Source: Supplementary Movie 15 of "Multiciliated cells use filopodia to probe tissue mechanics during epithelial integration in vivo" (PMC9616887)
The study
The authors image live Xenopus laevis embryos (around neurula stage 13) by confocal microscopy. Precursors of multiciliated cells (MCCs) move up from a deeper layer and may join the surface epithelium, a sheet of mucus-producing goblet cells. The authors study the mechanical interplay between MCCs and this sheet.

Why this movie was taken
It is a perturbation test. The MCC expresses CA-MYPT, a constitutively active myosin light chain phosphatase that lowers myosin II activity and so actomyosin contractility. Expression is mosaic. LifeAct-GFP (green) labels F-actin in both the goblet cells and the CA-MYPT MCC, including goblet cell junctions. H2B-RFP (magenta) is a nuclear marker for the CA-MYPT MCC; the small magenta specks elsewhere are not explained. Single panel, surface view; the projection method for this movie is not stated. The printed clock runs from 0 to 49 min, about 1 min per frame. Scale bar 10 µm. No control cell is identified in this movie.

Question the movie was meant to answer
When myosin II activity is lowered in an MCC, what do the cell and the goblet cell junctions around it do over time?

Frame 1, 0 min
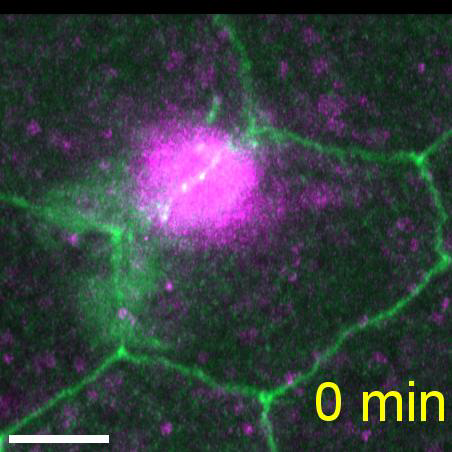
The embryonic skin of *Xenopus* is a two-layered system: goblet cells form the sealed surface sheet, held together by junctions lined with actin and myosin, while MCC precursors climb from below and must part those junctions without breaking the barrier. In other work on this tissue, MCCs probe the overlying junctions, remodel them into high-order vertices, where several cells meet, and anchor and insert there [PMC12274442]. Myosin II contractility would let an MCC pull on the junctions it grips. CA-MYPT dephosphorylates myosin light chain, so this test asks whether the MCC can still tug on and remodel the goblet network without that force.

At the start, the MCC appears to lie beneath the intact sheet. Its H2B-RFP nucleus, about 12 µm across, straddles a goblet–goblet junction, whose F-actin continues as a thin, beaded line across it between two vertices. Diffuse LifeAct surrounds the nucleus and continues under this junction, the adjoining one and parts of the goblet cells on either side, so it is probably the MCC body, already spread beneath three vertices. No actin-ringed MCC apical surface has opened. F-actin patches flank the nucleus along this junction, and a short actin rod lies just beyond it; these are probably MCC protrusions reaching toward the vertices, though one frame cannot show whether they pull. The surrounding junctions are continuous, some gently bent, which alone does not reveal their tension.

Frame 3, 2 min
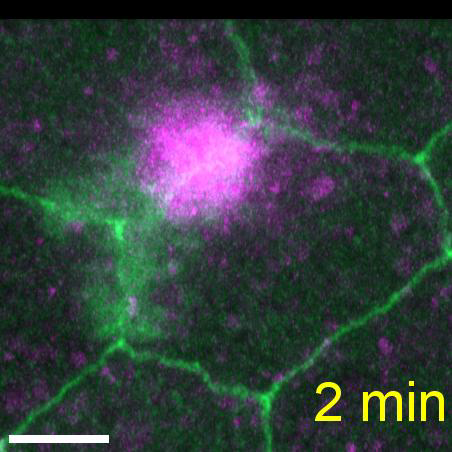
The MCC's F-actin seems to turn over quickly without yet reshaping the sheet. Within a minute, actin concentrates into a bright patch at one end of the junction over the nucleus, with a smaller branched focus midway along it; by 2 min both have faded, and the short rod beside the nucleus is no longer visible. This would fit protrusions that assemble and dissolve, since lowering myosin II activity need not stop actin polymerisation. However, the junction and nearby vertex also blur at 2 min, so a focal shift could explain some of the loss, and the foci could belong to goblet junctions rather than the MCC.

The vertices at either end of this junction stay about 17 µm apart, so the brief actin build-up produced no measurable junction shortening. That is compatible with weak pulling, but two minutes is too short to conclude so. The nucleus stays beneath the junction and no apical opening appears. Slight changes in the waviness of neighbouring junctions are too small to read as altered tension.

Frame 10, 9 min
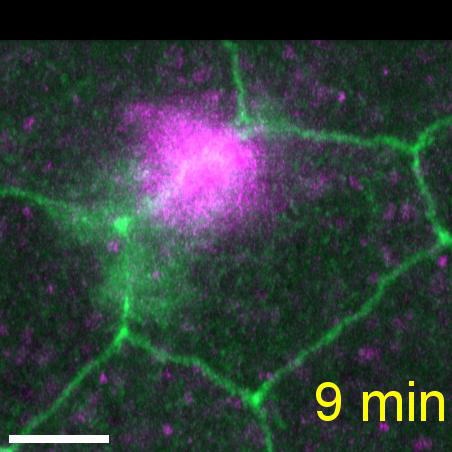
The MCC still makes actin in bursts, but these have not opened the goblet sheet. Along the junction over its nucleus, F-actin foci brighten by 4 min, fade by 6, return weakly at 8 and fade again. Beside the lower end of the adjoining junction, an actin arc at 4 min turns into spiky strands at 5 and a lobed loop 3–4 µm across at 6, nearly gone by 7. This recurrence strengthens the case for real actin turnover rather than focal drift alone, and suggests that polymerisation continues with myosin II activity lowered. The foci and loop could still belong to the goblet cells.

The left vertex, between the two junctions, gathers a compact actin spot, perhaps a protrusion gripping it or local junction remodelling. The diffuse LifeAct thins under the goblet cell on the far side of the adjoining junction by 7–8 min, and a faint trace appears just past the upper vertex at 9, so the MCC body probably keeps shifting under the sheet. The junction over the nucleus now spans about 16.5 µm instead of 17, and the adjoining one about 11 instead of 12. Weak pulling is possible, but tissue drift and goblet cells' own contractility could account for such small shifts. The nucleus remains under the junction, with no apical opening.

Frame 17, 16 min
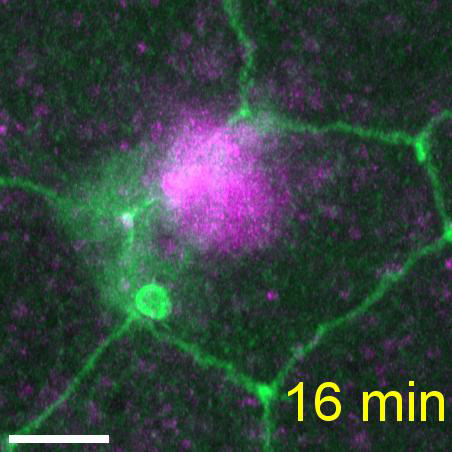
A small actin ring has assembled beside the vertex at the lower end of the adjoining junction. It is absent at 12 min, a faint speckled circle at 13 and a bright ring about 3.5–4 µm across at 14–15, and it fills in toward a disc by 16. It borders the diffuse LifeAct of the probable MCC body, so it could be the MCC's first apical foothold near a vertex. It lies well off the nucleus, though, and does not grow after 14 min, so an unmarked deep cell, or a goblet cell's actin-coated secretory or endocytic compartment, remains possible. The loop seen at nearly the same place at 6 min also makes a recurrent goblet structure plausible. Lasting junction contacts and expansion would favour emergence.

The MCC nucleus shifts about 2 µm relative to the vertices, deeper under the goblet cell on the ring's side, while diffuse LifeAct spreads back under the goblet cell across the adjoining junction, so the cell is probably still moving with myosin II lowered. The junction above the nucleus dips from about 16.5 to 15.4 µm and the adjoining one from 11 to 10. A modest pull by the MCC is possible, but goblet contraction or tissue strain could shorten both.

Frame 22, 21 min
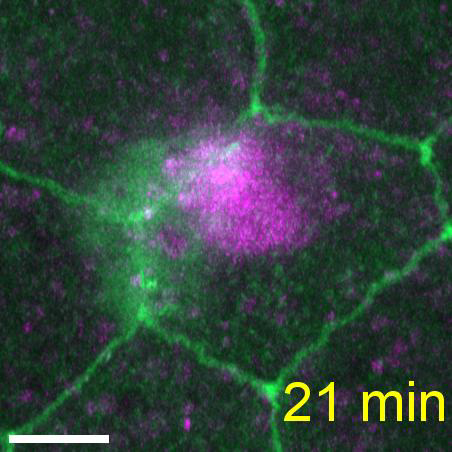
The small actin ring collapses instead of widening, so it gave no lasting opening. It narrows to an oval at 17 min, becomes a solid patch about 2.5 µm wide at 18, leaves only a remnant at 19 and is essentially gone by 20, with a few actin specks near its site at 21. This weakens the earlier idea of an MCC foothold: control MCCs in another movie of the study open a ring at a vertex that persists and widens. An aborted apical attempt remains possible, but a goblet cell compartment fits at least as well. In lung secretory cells, an actin coat assembles on a fused vesicle and compresses it over minutes, and blocking myosin II only partly inhibits this [PMC4359923]. Since the owner is unknown, the closure does not tell us how myosin loss affects the MCC.

The junction over the nucleus recovers slightly, from 15.4 to about 16 µm, so its earlier dip was not being held. The adjoining one keeps edging shorter, now near 9.6 µm against 12 at the start. A short actin streak over the nucleus at 21 min may be another brief protrusion. The MCC nucleus dims and lies roughly 2 µm further under the same goblet cell, and the diffuse LifeAct begins to draw back from the upper vertex, so the cell may be repositioning or sinking, though focus could contribute.

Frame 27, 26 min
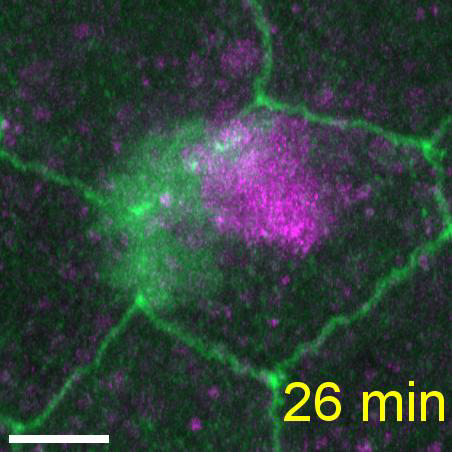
The MCC body compacts beneath the left vertex while its nucleus is displaced sideways. The diffuse LifeAct retreats from the upper vertex and from much of the goblet cell across the adjoining junction, leaving a smaller, rounder domain centred near the left vertex; its footprint is about a quarter smaller than at 16 min, while its brightness around that vertex hardly changes. The H2B-RFP nucleus moves roughly 2–3 µm further beneath the same goblet cell and dims. Because the two signals adjoin and change together, the diffuse actin probably belongs to the MCC. The cell may be withdrawing its spread edges before trying another route, or settling slightly deeper, since a lower position would also shrink and dim what is seen.

A bright actin focus persists at the left vertex, and short streaks along the junction over the nucleus strengthen by 25–26 min, so actin assembly continues with myosin II activity lowered. No actin-bounded opening appears. The junction over the nucleus spans about 16.5 µm and the adjoining one about 9. The adjoining junction's actin line flickers and is faint at 26 min, but its end vertices stay in place, so this does not show the junction parting.

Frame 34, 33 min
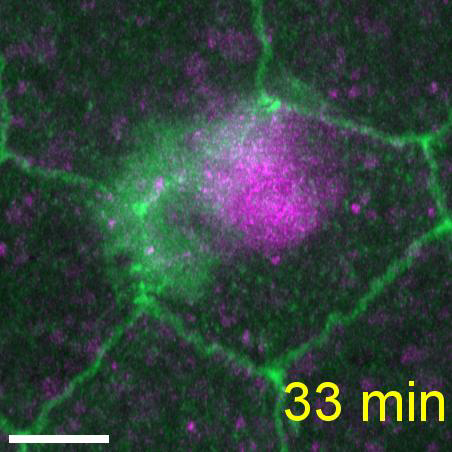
The MCC spreads again and now probes past the upper goblet vertex while staying under the sheet. Its LifeAct footprint re-extends from 28 min, and from 30 min a diffuse wedge lies just past this vertex, under the goblet cell across the junction. Only faint, brief traces were seen there at 9–10 and 15–18 min; this one is brighter and lasts to 33 min as the vertex's actin becomes a pair of bright foci. It is probably a broad MCC lobe, so the cell again reaches all three vertices around it. An actin strand runs beside the junction leaving the left vertex at 30–31 min, and foci cluster at the lower vertex by 33. The protrusive machinery, which depends mainly on actin polymerisation, thus seems to keep working with myosin II lowered.

The renewed contact brings no further shortening: the junction over the nucleus stays near 16.5 µm and the adjoining one near 9, and no apical opening forms. The nucleus looks rounder and shows an off-centre H2B-RFP bright region at 30–32 min, lost by 33. This could be a nuclear bulge rising toward the surface or rotating, or a change in depth relative to focus.

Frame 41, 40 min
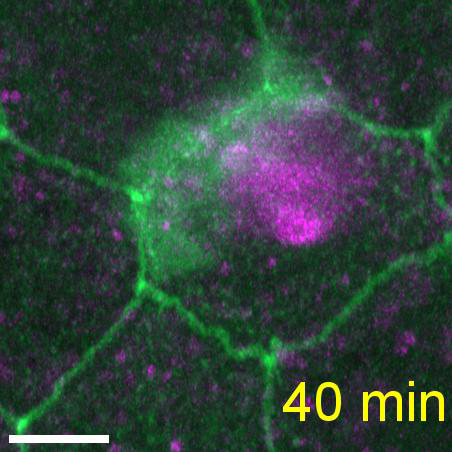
The MCC body abruptly changes its hold on the sheet without breaking through. Until 39 min its diffuse LifeAct lies on both sides of the adjoining junction; at 40 it has vanished from under the goblet cell on the far side, while a continuous band follows the junction over the nucleus and a broader wedge extends past the upper vertex. The lobe therefore seems to leave one goblet cell and shift toward the upper vertex. The junction running away from the left vertex straightens in the same minute, two lower goblet junctions kink and H2B-RFP concentrates at the nucleus's far end, so a jerk of the tissue or a focal shift probably contributes.

The adjoining junction barely responds, measuring about 9 µm before and after, and the junction over the nucleus stays near 17, back at its starting length. If the MCC had been holding the adjoining junction short from that side, it should have recoiled; weak pulling would fit, though the MCC still lies under its other side.

Actin still turns over quickly: a rod on the adjoining junction and a ring about 3 µm wide at the upper vertex appear at 34 min and are gone by 35. A dark notch with actin specks on its rim indents the lobe near the upper vertex at 36–37 and becomes a 2.5 µm ring at 38, gone by 39. A swollen goblet compartment that then acquires an actin coat could do this, but the owner is unclear and neither ring gives a lasting opening.

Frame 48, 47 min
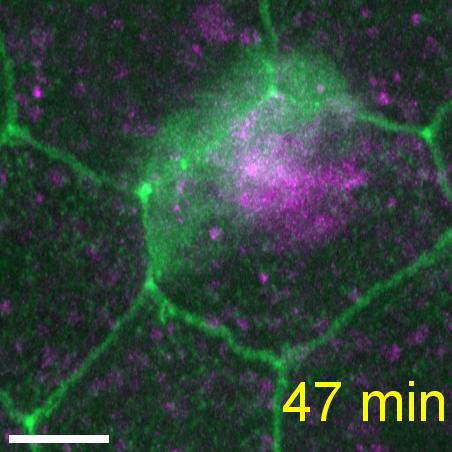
The MCC spreads further beneath the upper vertex but still does not enter the sheet. By 47 min its diffuse LifeAct forms a broader, rounded lobe there, under the goblet cells on both sides of the junction, and it overlaps the nucleus more, as the nucleus drifts back roughly 2 µm toward its starting junction. The body stays off the goblet cell it left at 40 min, so that retreat was lasting. MCC cytoplasm may be gathering above the nucleus, although a change in depth could look similar.

The adjoining junction's F-actin runs as two parallel lines almost 1 µm apart at 41–42 min, closing by 44. The goblet cortices may have been pushed slightly apart, or the junction tilted so that both edges showed; the lines stay joined at the vertices and never round up into an opening. Protrusive actin stays brief. Streaks flare at the left vertex at 41–42 min, a rod stands beside the lower vertex at 42, and a roughly 3 µm actin triangle at the upper vertex at 45 collapses by 46. The triangle could be an abortive opening or goblet junction remodelling.

The adjoining junction holds at about 9 µm and the one over the nucleus goes from 17 to 16.5. The lower goblet junctions largely straighten, so their bending at 40 min was transient and not evidence of lasting slack. The H2B-RFP bright region at the nucleus's far end fades by 44 min while another strengthens near the junction, which fits nuclear tilting or deformation.

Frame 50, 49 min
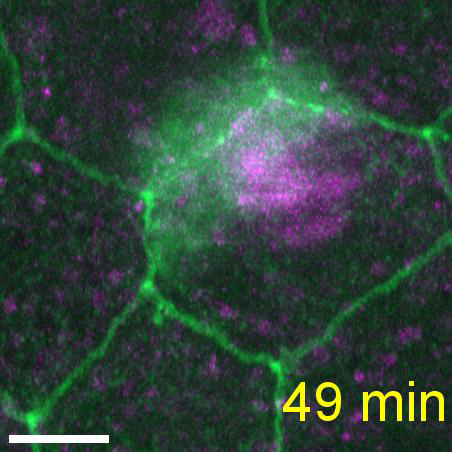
The MCC ends the movie still beneath a closed goblet sheet, with its actin active but no apical surface opened. The F-actin focus on the junction over the nucleus, near the left vertex, is gone by 48 min, and another appears midway along the junction at 49. Right of the upper vertex, the blurred junction sharpens into a beaded line by 49 min, arguing that it had not parted; a focal change could explain part of this. The MCC lobe and nucleus stay in place.

The adjoining junction ends at about 9 µm, having shortened from 12 mostly in the first 26 min, and the junction over the nucleus at 16, after dipping to 15.4 at 14–16 min and recovering. So the network was not frozen. Residual MCC pulling, the goblet cells' own contractility or tissue movement could cause these changes.

Overall, protrusion and spreading persist without insertion, consistent with myosin II being needed for effective pulling. In another movie of the study, two junctions over an MCC without CA-MYPT each lose about a third of their length in the same 49 min, more than here, but one cell of unmatched stage is weak comparison. Without a matched control, 49 minutes cannot separate failure from delay.

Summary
Goblet cells seal the skin with actin-lined junctions. From other work in this tissue, MCCs climb from below, probe and remodel the junctions, and anchor and insert at high-order vertices [PMC12274442]; myosin II is expected to power the pulling. Here, the MCC carrying CA-MYPT stays beneath a closed sheet for 49 min. At 0 min its nucleus straddles a goblet junction and diffuse LifeAct, probably its body, already lies under three vertices. Actin foci, streaks and rods then come and go within minutes, though some may belong to goblet cells. A small actin ring beside the lower vertex forms at 13–14 min and collapses by 20. By 26 min the body has compacted around the left vertex, a quarter smaller, while the nucleus shifts under one goblet cell. From about 30 min a lobe spreads past the upper vertex; at 40 min the body abruptly leaves the goblet cell across the adjoining junction and stays off it. The adjoining junction shortens from about 12 to 9 µm, mostly by 26 min, then holds. The junction over the starting nucleus dips from 17 to 15.4 µm at 14–16 min, recovers by 36–40, and ends at 16.

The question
The movie answers partly. With myosin II activity lowered, the MCC appears to keep assembling actin and to spread, withdraw and spread again under goblet vertices, but it opens no lasting apical surface. The goblet network remains closed and changes modestly: one junction loses a quarter of its length, another shortens by a tenth and recovers, and bending at 40 min reverses. In other movies of the study, two junctions over an MCC without CA-MYPT each lose about a third of their length in 49 min (Movie 11), and control MCCs open rings at vertices that persist and widen (Movie 5). This is compatible with weakened pulling and insertion, but does not prove it: these cells are not stage-matched, tension was not measured, LifeAct labels both cell types, and focus varies. Failure cannot be distinguished from delay, nor MCC pulling from goblet contraction.

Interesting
First, some shortening survives. The adjoining junction loses about a quarter of its length, but a junction on the far side of the same goblet cell, away from the MCC, also shortens by about a tenth before its end reaches the edge of view, so tissue strain may explain part. When the MCC body leaves one side of the adjoining junction at 40 min, that junction lengthens by less than 1 µm. In Movie 12, a junction contacted by an MCC shortens from 14 to 9 µm, then relengthens to 12 as contact is lost. The small response here may mean little force was held, although the MCC stayed under the other side. Myosin imaging and laser cuts, with control MCCs and MCC-free regions, would test this.

Second, the MCC body and nucleus move separately. The nucleus drifts up to 6–8 µm from its starting junction by 40 min and comes back to about 5, while the body shifts from the left and lower vertices to the upper one. The cell may be searching the vertices without securing any. I am moderately sure of the displacements, less of their meaning, because depth may contribute. Membrane-labelled MCCs in 3D stacks would show it.

Third, rings or loops of 2.5–4 µm recur at 6, 14–17, 34 and 38 min, each at or near a vertex, and none lasts. The last follows a dark notch in the MCC lobe. They could be aborted MCC openings or swollen goblet compartments gaining an actin coat during secretion or uptake. The transience is clear, ownership unknown. LifeAct restricted to one cell type, with a mucin or endocytic marker, would decide.

